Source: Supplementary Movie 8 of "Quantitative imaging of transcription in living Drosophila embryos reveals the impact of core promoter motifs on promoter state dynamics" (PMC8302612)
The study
The authors put short core promoters in front of the same reporter gene, at the same genomic site and under the same snail enhancer (snaE), and film transcription in living embryos to test how promoter sequence and polymerase pausing relate to transcriptional bursting.

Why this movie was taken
It is the knockdown half of a pair. The embryo carries the snaE<kr<24xMS2-yellow reporter (kruppel promoter) and is maternally depleted, by nos:GAL4-driven RNAi, of Nelf-A, a subunit of the pause-inducing NELF complex; the control, a separate movie, uses white RNAi. Red is His2Av-RFP, marking nuclei and chromosomes. Green is MCP-GFP, which binds MS2 loops in the new RNA, so sites of reporter transcription appear as bright green spots. Single panel, ventral side of the embryo, centred on the presumptive ventral midline. The movie represents nuclear cycle 14, beginning at mitosis. Stacks of 30 planes, 0.5 µm apart, were taken every 3.86 s; the printed clock (apparently h:min:s) runs from 00:00:00 to 00:54:25. No scale bar is visible.

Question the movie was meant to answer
When Nelf-A is depleted, when and where do reporter transcription spots appear, and how does their signal behave over time?

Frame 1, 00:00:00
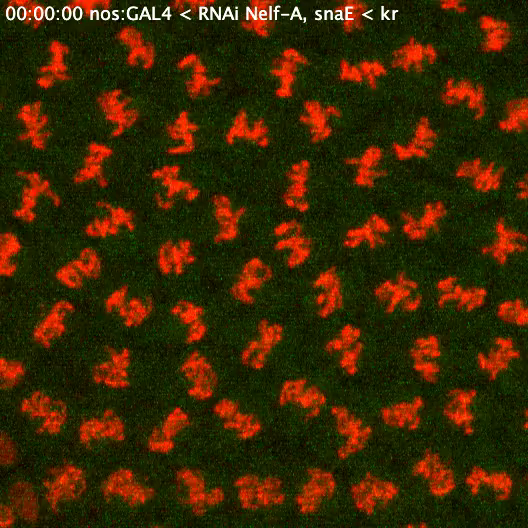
This is the syncytial blastoderm of a Drosophila embryo, where nuclei share one cytoplasm beneath the surface and divide almost in unison. On the ventral side, Dorsal and Twist normally activate the snail enhancer in the future mesoderm. Here that enhancer drives the kruppel promoter, and nascent reporter RNA carries MS2 loops that gather MCP-GFP into a spot at the gene. The spot's brightness therefore tracks how many polymerases are on the gene with loops already transcribed. NELF normally helps hold polymerase paused just downstream of the promoter. With maternal Nelf-A depleted, the movie asks whether weakened pausing changes when nuclei switch on or how they burst, a judgement that needs the white RNAi control.

At this moment the nuclei are in the mitosis that leads into cycle 14. His2Av-RFP marks compact chromosome masses with projecting arms and no separated daughter sets, which fits prometaphase to metaphase. Masses along one edge look rounder and looser, so they are probably slightly earlier in a mitotic wave. No transcription spots are visible, and MCP-GFP is only a diffuse haze. That is expected, because condensed mitotic chromosomes shut down transcription and unfinished transcripts are lost, so cycle 14 transcription should start from a nearly clean baseline.

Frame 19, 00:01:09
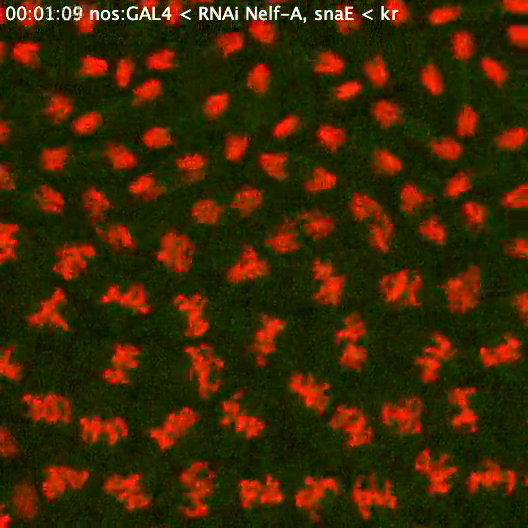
The embryo is splitting its chromosomes in a wave of anaphase, which starts at the edge opposite the looser masses noted earlier and has now crossed about half the field. There, His2Av-RFP masses opened into paired plates or rings and then became two compact daughter sets, each nucleus taking roughly 15–30 s. Nuclei at the front are separating now, while those beyond it still hold metaphase-like masses with projecting arms. The looser row has since tightened and remains undivided, which supports its being later in the wave.

Neighbouring nuclei share cytoplasm, and in other work on fly embryos Cdk1 activity sets up such waves. Here, APC/C probably triggers cohesin cleavage in each nucleus with a slight delay from one to the next. No MCP-GFP spots are visible, even in the daughters, whose chromatin is still condensed. Nuclei therefore enter cycle 14 at staggered times, so reporter onset should be timed from each nucleus's own anaphase before judging any effect of Nelf-A loss.

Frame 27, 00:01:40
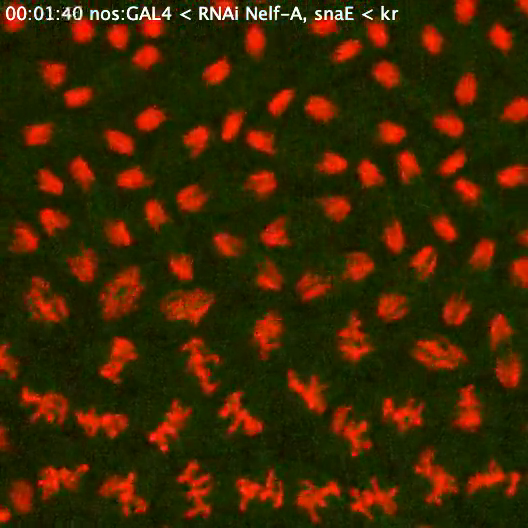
The anaphase wave keeps sweeping across the embryo, advancing a little more than one row of nuclei in about 30 s. Its front is slightly oblique, so nuclei in the same row do not all split together. Nuclei just ahead of it open from irregular metaphase masses into hollow, paired plates and then part, while the last rows keep metaphase-like chromosomes with projecting arms.

Behind the front, daughters that had frayed, brush-like edges draw into smoother ovals. Kinetochores probably lead toward the poles and the longer arms trail, then follow and compact. A few sister pairs are briefly joined by thin His2Av-RFP strands, which clear within about 10 s. These are likely stretched arms, and I see no lasting bridges, so Nelf-A depletion causes no obvious segregation failure here.

The earliest daughters have not yet visibly swollen into interphase nuclei. Consistent with that, no MCP-GFP spots have appeared, so the reporter still looks silent.

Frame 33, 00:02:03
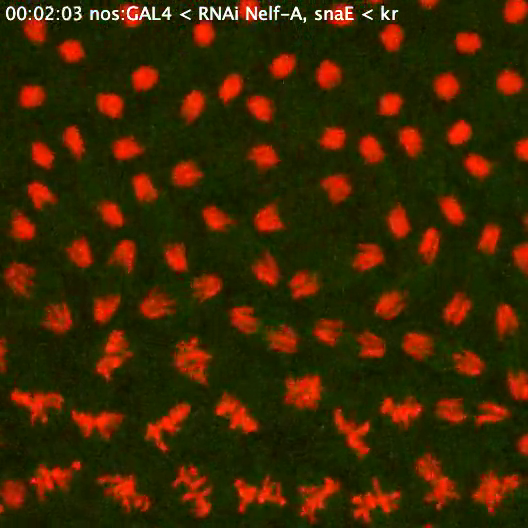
The embryo is pushing its new daughter nuclei away from the anaphase front as it finishes separating them. Displacement grows with distance: the still-metaphase rows hardly move, daughters a few rows behind the front shift modestly, and the oldest move about twice as far. The nuclear layer is therefore stretching behind the wave, rather than the whole embryo drifting. Probably each elongating anaphase spindle pushes on its neighbours through the shared cytoplasm and cortex, so small displacements add up. In other work on fly embryos, nuclei later move back.

The front advances about another row, obliquely: on its leading side a nucleus in the next-to-last row has split within about 15 s, while on the lagging side nuclei two rows from the edge are only now loosening. Newly parted daughters still trail chromosome arms, whereas the oldest are nearly round and smooth, consistent with telophase. Their chromatin remains compact and no MCP-GFP spots appear, so this interval still shows no early reporter onset with Nelf-A depleted.

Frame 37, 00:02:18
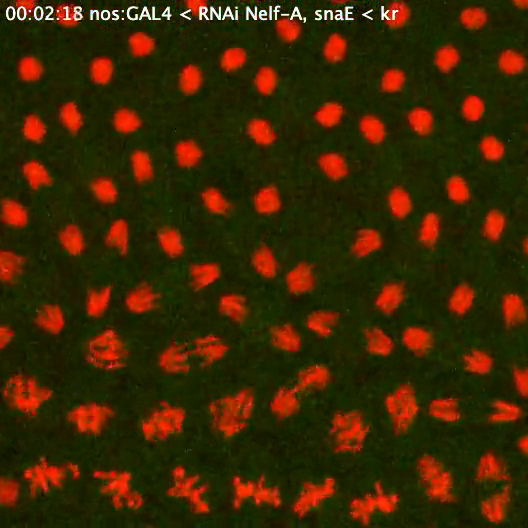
The embryo releases nearly all of the next-to-last row into anaphase within this 15 s, most of it in the last 8 s. Six nuclei along that row loosen from armed metaphase masses into hollow, striated pairs almost together. Two nuclei nearer the older daughters part, still joined by thin strands. On the leading side, one last-row nucleus has opened and split and its neighbour is opening, while the other six hold metaphase. The front thus covers about a row in half the time estimated earlier. Cdk1 activity may be falling over a broader area, though the sample is small.

The older daughters finish collecting their chromosomes: several teardrop-shaped ones draw in their trailing arms and round up, consistent with telophase condensation. They keep moving away at a steady pace, while the last row stays nearly still, which supports stretching behind the wave. Chromatin remains compact, with no swelling and no MCP-GFP spots, so the reporter still appears silent.

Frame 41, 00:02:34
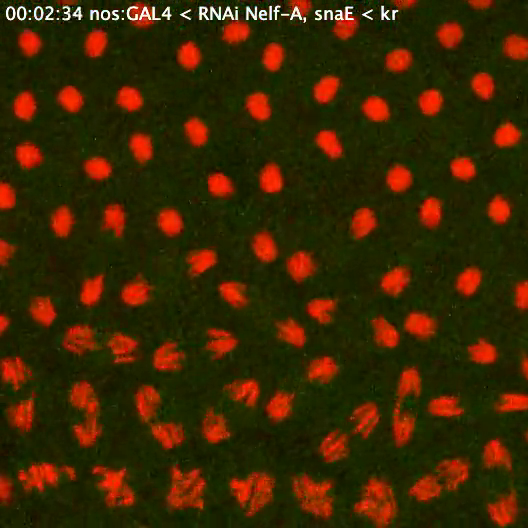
The embryo has almost finished sweeping anaphase through the imaged nuclei. Six next-to-last-row nuclei that had just loosened are now daughter pairs, roughly 15 s from opening to parting, consistent with the earlier per-nucleus estimate. In the last row the wave runs from the leading side: one nucleus has parted into daughters, four have opened into broad, striated masses, and the two on the lagging side still hold armed, metaphase-like chromosomes. Sister separation is therefore rapid within each nucleus, while its start is graded along the row, as expected if APC/C activation spreads through shared cytoplasm.

One new pair is still connected by thin His2Av-RFP strands, probably trailing arms. Older daughters keep moving away, with the farthest shifting most and the last row barely moving, consistent with elongating spindles stretching the nuclear layer. These daughters grow rounder and smoother but do not swell, and no MCP-GFP spots appear, so reporter transcription has not visibly restarted.

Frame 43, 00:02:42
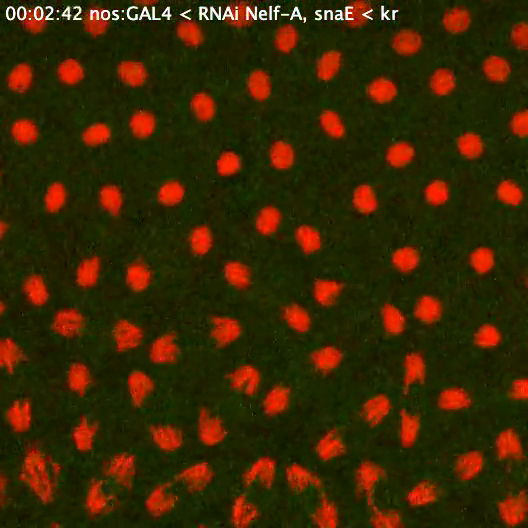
The embryo has now released every fully visible nucleus into anaphase, so the wave has crossed the field. In the last row, the four nuclei that were broad and striated have become daughter pairs. Of the two lagging metaphase nuclei, one has split into hollow, frayed halves and the endmost has opened into a long, striated mass. The wave thus ran to the lagging side as expected, and cohesin cleavage is probably complete or nearly so throughout the field. Nuclei moved two to three times their usual distance in this step, and chromosomes advanced by about as much, so the recording probably skipped some seconds here and anaphase was not really faster.

The pair previously joined by strands has separated further, leaving only tapering tails. This supports trailing arms rather than a lasting bridge.

Older daughters keep moving away from the last row and also fan out sideways along the front, while the last row's pair centres hardly move. This diverging flow fits the combined push of elongating spindles better than uniform drift. Older daughters stay compact, with only the farthest beginning to look slightly larger and dimmer, and no MCP-GFP spots appear, so the reporter remains visibly silent.

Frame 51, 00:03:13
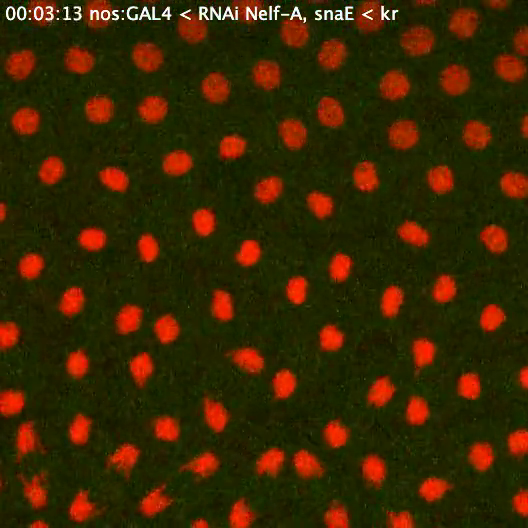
The embryo's oldest daughters are now leaving mitosis. Nuclei farthest from the last row grow visibly wider and their His2Av-RFP dims, as expected when chromatin decondenses and spreads its histones over a larger nucleus. Nuclear envelopes have probably re-formed and begun importing protein. Swelling begins roughly 2 min or slightly more after these nuclei divided, and it is further along on the leading side, so mitotic exit follows the same oblique order as anaphase.

Middle rows are still in the preceding telophase step, drawing in frayed arms and tightening into small ovals. The endmost lagging nucleus has split last of all, and frayed chromosome ends still reach toward each other across the gap between its daughters.

The outward flow is now slowing. The oldest nuclei stop while middle rows keep moving, so the farthest no longer shift most. Probably most spindles have finished elongating. No MCP-GFP spots are visible, even in swelling nuclei, so early decondensation has not yet brought detectable reporter transcription.

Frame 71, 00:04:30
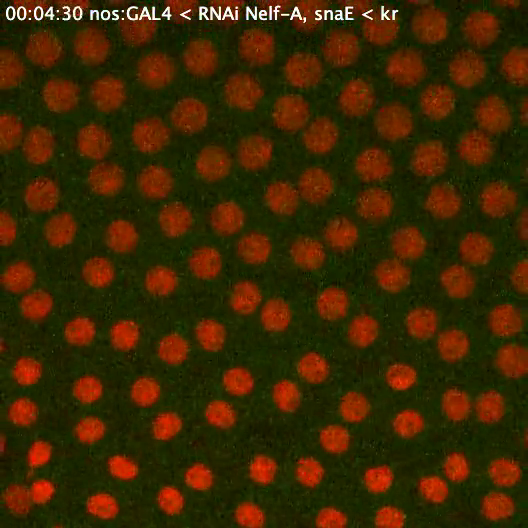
The embryo's wave of mitotic exit has now swept through the middle rows. Their compact ovals round up, widen and dim in His2Av-RFP as chromatin decondenses and envelopes probably resume import. The last rows are still small and bright but have just begun to round, so the anaphase order is preserved.

The nuclear layer has also reversed. Far rows start back toward the last row by about 00:03:20 and middle rows about 15 s later. Far nuclei travel most while the last row barely moves, so the stretched layer is recoiling. Spindle disassembly plus elastic or actomyosin forces in the shared cortex could explain this; other filmed fly embryos also show collective nuclear displacements after anaphase that relax slowly (PMC3813724).

On the lagging side, the last pair to divide leaves small His2Av-RFP fragments in the gap between its daughters, and a thin tail still hangs from one of them. Lagging chromosome pieces are likely, but one case cannot be blamed on Nelf-A loss. Beside the pair lies a dim, smooth nucleus with no visible division, probably below the cortical layer.

No persistent MCP-GFP spots appear, even in the most swollen nuclei, so reporter onset still lags decondensation.

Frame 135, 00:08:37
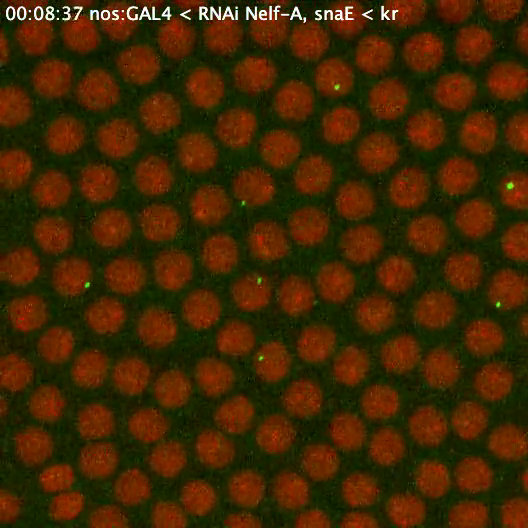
The embryo has restarted reporter transcription, but only in scattered nuclei. The first MCP-GFP spot appears by about 00:05:31 in one nucleus on the leading flank. It strengthens until about 00:06:20, drops to less than half by 00:07:12 and is bright again by 00:07:58, so this gene probably fired one short burst before a stronger one. Another emerges near 00:07:00, and seven nuclei carry one clear spot each at 00:08:37. Spots strengthen as more polymerases probably load and carry MS2 loops; a single spot fits one reporter copy.

Onset does not simply follow the anaphase wave. Active nuclei sit among silent neighbours of similar age, so after decondensation each promoter probably still waits for a chance activation step involving Dorsal/Twist and preinitiation complex assembly. Nelf-A depletion has not made onset immediate or uniform, though its effect on timing needs the control.

Nearly all nuclei have enlarged and dimmed in His2Av-RFP, and the layer's recoil has largely ended by about 00:05:40. The formerly tailed sister pair remains small and close, without a visible strand; segregation may have been imperfect there.

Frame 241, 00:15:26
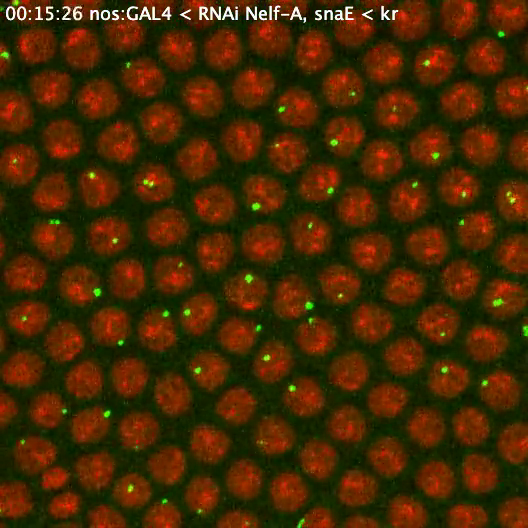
The embryo is recruiting many more nuclei into reporter transcription, from seven to roughly 50, or a little under half of the field. Most join after about 00:10:48, individually among silent neighbours, which supports a slow chance activation step even with Nelf-A depleted.

Once on, most genes stay on and gain MCP-GFP, so polymerases are probably loading faster than transcripts finish. Output still varies: one early nucleus dims by 00:09:46, has no evident spot at 00:10:48 and is active again by 00:12:05, perhaps a pause between bursts. The first strong leading-flank nucleus remains active, but its spot is weak at the end.

A few spots now look double, probably because replication gave one reporter copy two sister chromatids, both transcribing. His2Av-RFP also becomes patchier, with bright foci, as chromatin probably sorts into denser domains. The small sister pair stays bright, compact and silent, consistent with imperfect segregation. Any NELF effect still needs the control.

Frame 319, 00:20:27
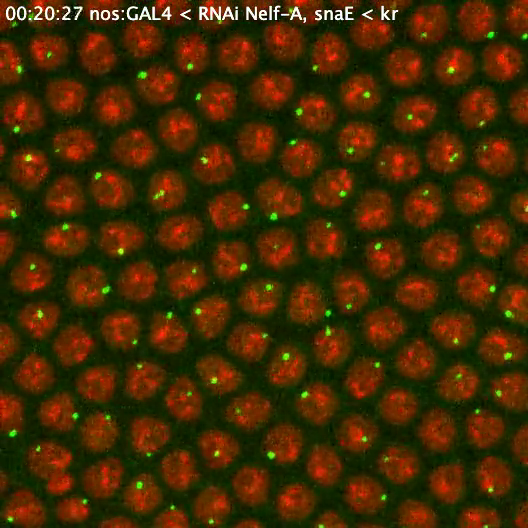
The embryo has brought most nuclei into reporter transcription, from about 50 to roughly 80, or around 70% of the field. The new nuclei are spread over the whole field, so no side clearly leads or lags. They still join singly: one shows a weak MCP-GFP spot at 00:18:00 and a clear one by 00:20:27, as polymerases probably fill the gene over a few minutes.

Genes can also fall silent without ending activity for good. One nucleus loses its spot by 00:17:06 and shows only a faint one again near 00:20:12, a gap of about three minutes that fits an inactive promoter state. A neighbour fades by 00:18:00 and stays off. So with Nelf-A depleted, the promoter still shows long silent periods; whether their length changes needs the control.

One of the small sisters now has a spot at its edge, so it is probably delayed rather than permanently silent. His2Av-RFP foci sharpen as chromatin domains presumably mature.

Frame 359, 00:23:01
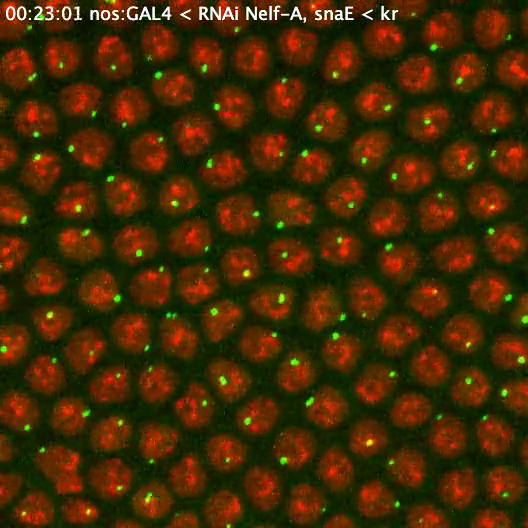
The embryo is nearing full recruitment: roughly 95 nuclei, or well over four-fifths of the field, now carry an MCP-GFP spot. The newcomers are scattered evenly through the field, so the pattern is filling in rather than spreading into new territory. Nuclei still join singly, and about a dozen remain silent among active neighbours, which favours a chance wait at each promoter over a local shortage of activator.

Individual genes ramp up quickly. Two nuclei with faint spots at 00:20:27 have clear ones within about 1–2 minutes, faster than the few minutes I suggested earlier, probably as successive polymerases load. Another shows its first weak spot near 00:22:38. A few active genes dim meanwhile, so output still fluctuates with Nelf-A depleted.

More spots look elongated or double, consistent with both replicated chromatids being transcribed. The small sister that gained a spot keeps it; its silent partner now abuts a larger neighbour, and projected overlap could explain their apparently joined His2Av-RFP.

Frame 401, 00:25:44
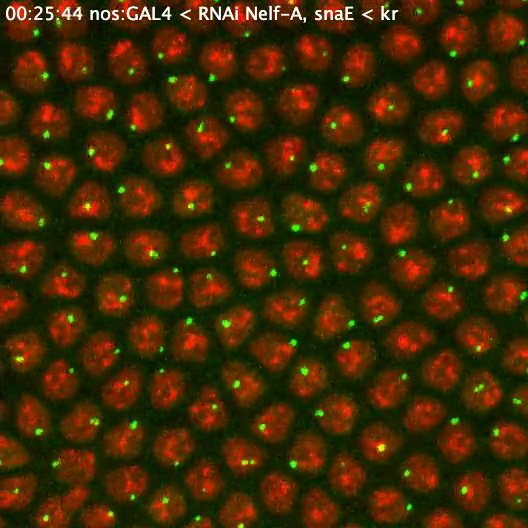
The embryo is now near a plateau of reporter activity, with roughly 100 nuclei, or about nine-tenths of the field, carrying an MCP-GFP spot. The last recruits are isolated: a few silent nuclei surrounded by active ones gain weak spots, and a nucleus that was faint at 00:23:01 now has a strong, elongated one. At least three nuclei stay silent throughout among active neighbours, which presumably receive similar Dorsal and Twist input, so the holdouts probably reflect chance promoter states.

Most active genes keep their spots through the interval while brightness rises and falls, suggesting sustained polymerase loading with uneven output. At least one loses its visible spot. With Nelf-A depleted, the promoter can therefore sustain long activity, but still fluctuates; the control must show whether this differs. One single spot resolves into two, consistent with sister chromatids separating.

The small silent sister has come apart from its larger neighbour, which supports projected overlap rather than fusion.

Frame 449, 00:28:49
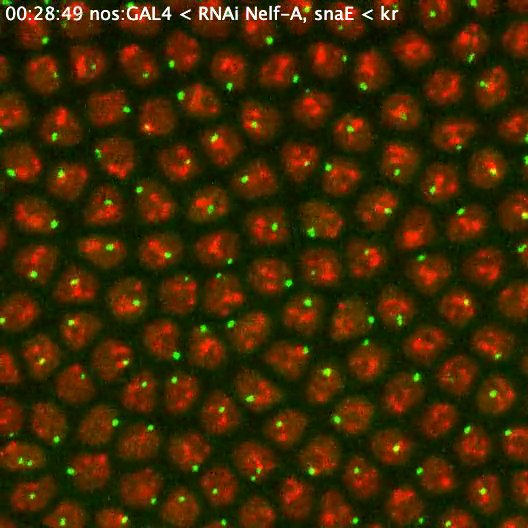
The embryo holds its reporter plateau: about nine-tenths of the nuclei still carry an MCP-GFP spot, and few change state. Output within active nuclei keeps shifting. One weak spot strengthens by 00:27:16 and stays bright, while another active nucleus ends with only a faint one. Such changes last tens of seconds or more, so polymerase loading probably rises and falls without the promoter shutting off fully. Several holdouts remain silent among active neighbours, supporting local chance rather than missing activator, although one other nucleus gains a paired spot. Whether Nelf-A loss alters this balance still needs the control.

One spot stretches into two by 00:27:47 and draws together again, so sister gene copies probably move relative to each other.

The nuclear layer drifts about a third of a nucleus in one direction with its spacing kept, and shows no convergence toward the midline. The small silent sister is no longer visible; it may have sunk from the cortex, as defective nuclei do in other fly embryos.

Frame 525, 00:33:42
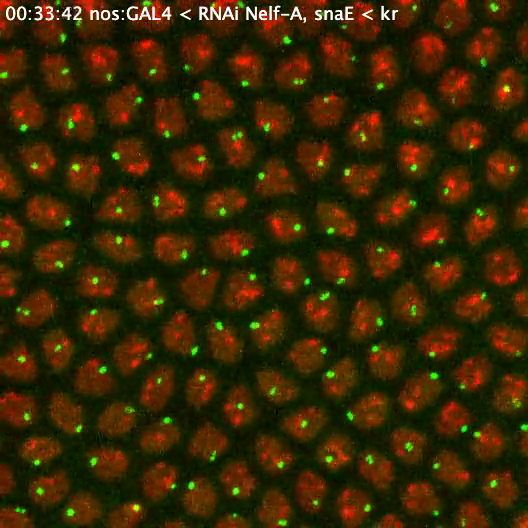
The embryo is now close to complete recruitment, with almost every nucleus carrying an MCP-GFP spot. Several holdouts surrounded by active neighbours have finally switched on, some weakly, while at least two remain without a clear spot. Their very late onset suggests that a long wait before activation, rather than missing competence, kept most of them silent.

Active genes also change output. Two weak genes become clearly brighter by about 00:30:21–00:31:15 and stay bright, as expected if polymerases load more often. Another loses its faint spot by 00:31:15, shows it weakly again by 00:32:56 and is clear at 00:33:42, so the promoter still pauses for a minute or so with Nelf-A depleted.

The nuclei become narrower and more angular, probably as cellularization membranes and apico-basal elongation reshape them. The layer keeps drifting together, but its two flanks are now very slightly closer. This could be early convergence, though it is too small to call gastrulation.

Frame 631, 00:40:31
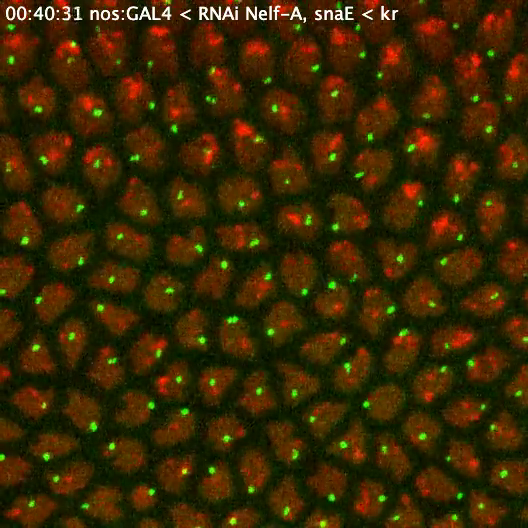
The embryo is holding reporter transcription near saturation: almost every nucleus keeps an MCP-GFP spot, though at least one still lacks a clear one. Polymerase loading remains uneven. One faint gene is clear by 00:34:52 and stays bright, while a neighbour that began strong weakens within about a minute, partly recovers and ends faint. With Nelf-A depleted, the promoter can therefore sustain output while still fluctuating; the control must show whether that differs.

His2Av-RFP patches dim in all nuclei at once, in a single 8 s step at about 00:34:05, while the reporter spots persist, so imaging depth probably shifted and the chromatin did not itself become smoother. Strong patches return over the next several minutes, mainly along one flank, often at the end of the nucleus opposite the MCP-GFP spot. In other work, fly blastoderm nuclei gather heterochromatin apically. On that flank the stack may now catch more of the apical ends, because nuclei are tilted on the embryo's curve or lie deeper.

Many nuclei become wedge-shaped, consistent with continuing cellularization. The layer drifts together but its flanks ease slightly apart, so the small approach noted earlier has not developed into visible gastrulation.

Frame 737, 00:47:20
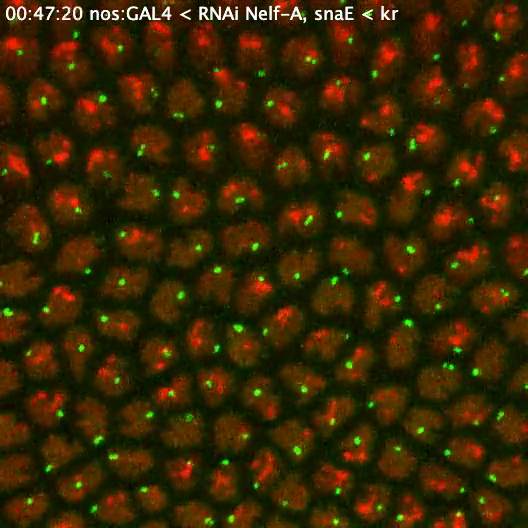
The embryo keeps the reporter on in nearly every nucleus, but the signal is weakening along the flank with the strongest His2Av-RFP patches. There, one gene with a clear MCP-GFP spot dims over several minutes to a faint, patchy signal by 00:46:11, and the typical spot loses about a fifth of its brightness after about 00:43. Rows farther away dim much less, so bleaching alone is unlikely. Polymerases may be loading less often on that flank, or its nuclei may be settling deeper so that their spots leave the imaged depth. Another gene there weakens, recovers and fades again on a scale of about a minute, so bursting continues with Nelf-A depleted. Elsewhere many spots stay strong, several as doublets that part and rejoin as sister copies probably move.

Strong His2Av-RFP patches now appear in many nuclei beyond that flank. Flank tilt alone therefore cannot account for them; maturing heterochromatin or a shift in imaging depth remain possible. Several wedge-shaped nuclei become rounder. The layer barely moves until a slight common slide in the last minute, and its flanks do not converge, so gastrulation has not visibly begun.

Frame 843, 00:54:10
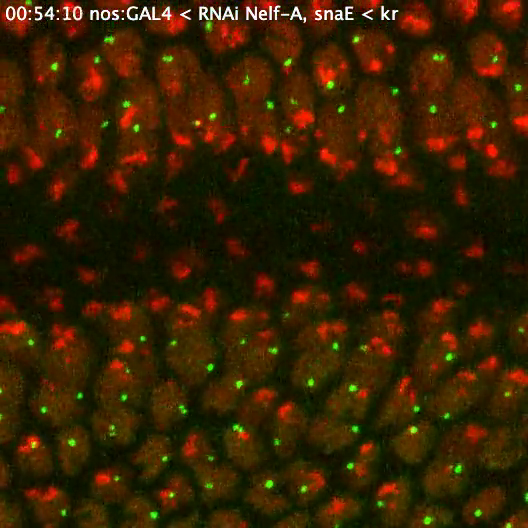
The embryo has begun gastrulating: mesoderm nuclei along the midline are sinking as the ventral furrow starts to form. From about 00:48 the whole nuclear layer slides the same way, slowly at first and faster from about 00:49:30. MCP-GFP spots in the rows that will sink fade first, from about 00:48:50, nuclear bodies there dim by 00:50:41, and within three more minutes a band several rows wide keeps only small His2Av-RFP patches. These are probably apical heterochromatin caps, still within the imaged depth while the rest of each nucleus has dropped below it. In other work, apical myosin constricts these cells under Twist and Snail, pushing cytoplasm and nuclei basally.

Rows in the band travel roughly three nuclear widths while rows farther ahead move about two, so tissue crowds together there as well as sliding. On both sides, nuclei look elongated, with many caps facing the band, so these cells are probably tilting inward.

Almost all MCP-GFP spots in the band vanish along with the nuclear bodies, while flanking nuclei stay active. Sinking explains this better than coordinated shutdown. The nuclei whose spots weakened over the previous minutes are largely those now in the band, so early sinking probably explains that dimming too. Nelf-A depletion has not prevented furrow onset, and in other work embryos lacking maternal NELF-A also gastrulate if they reach the blastoderm stage (PMC2901382).

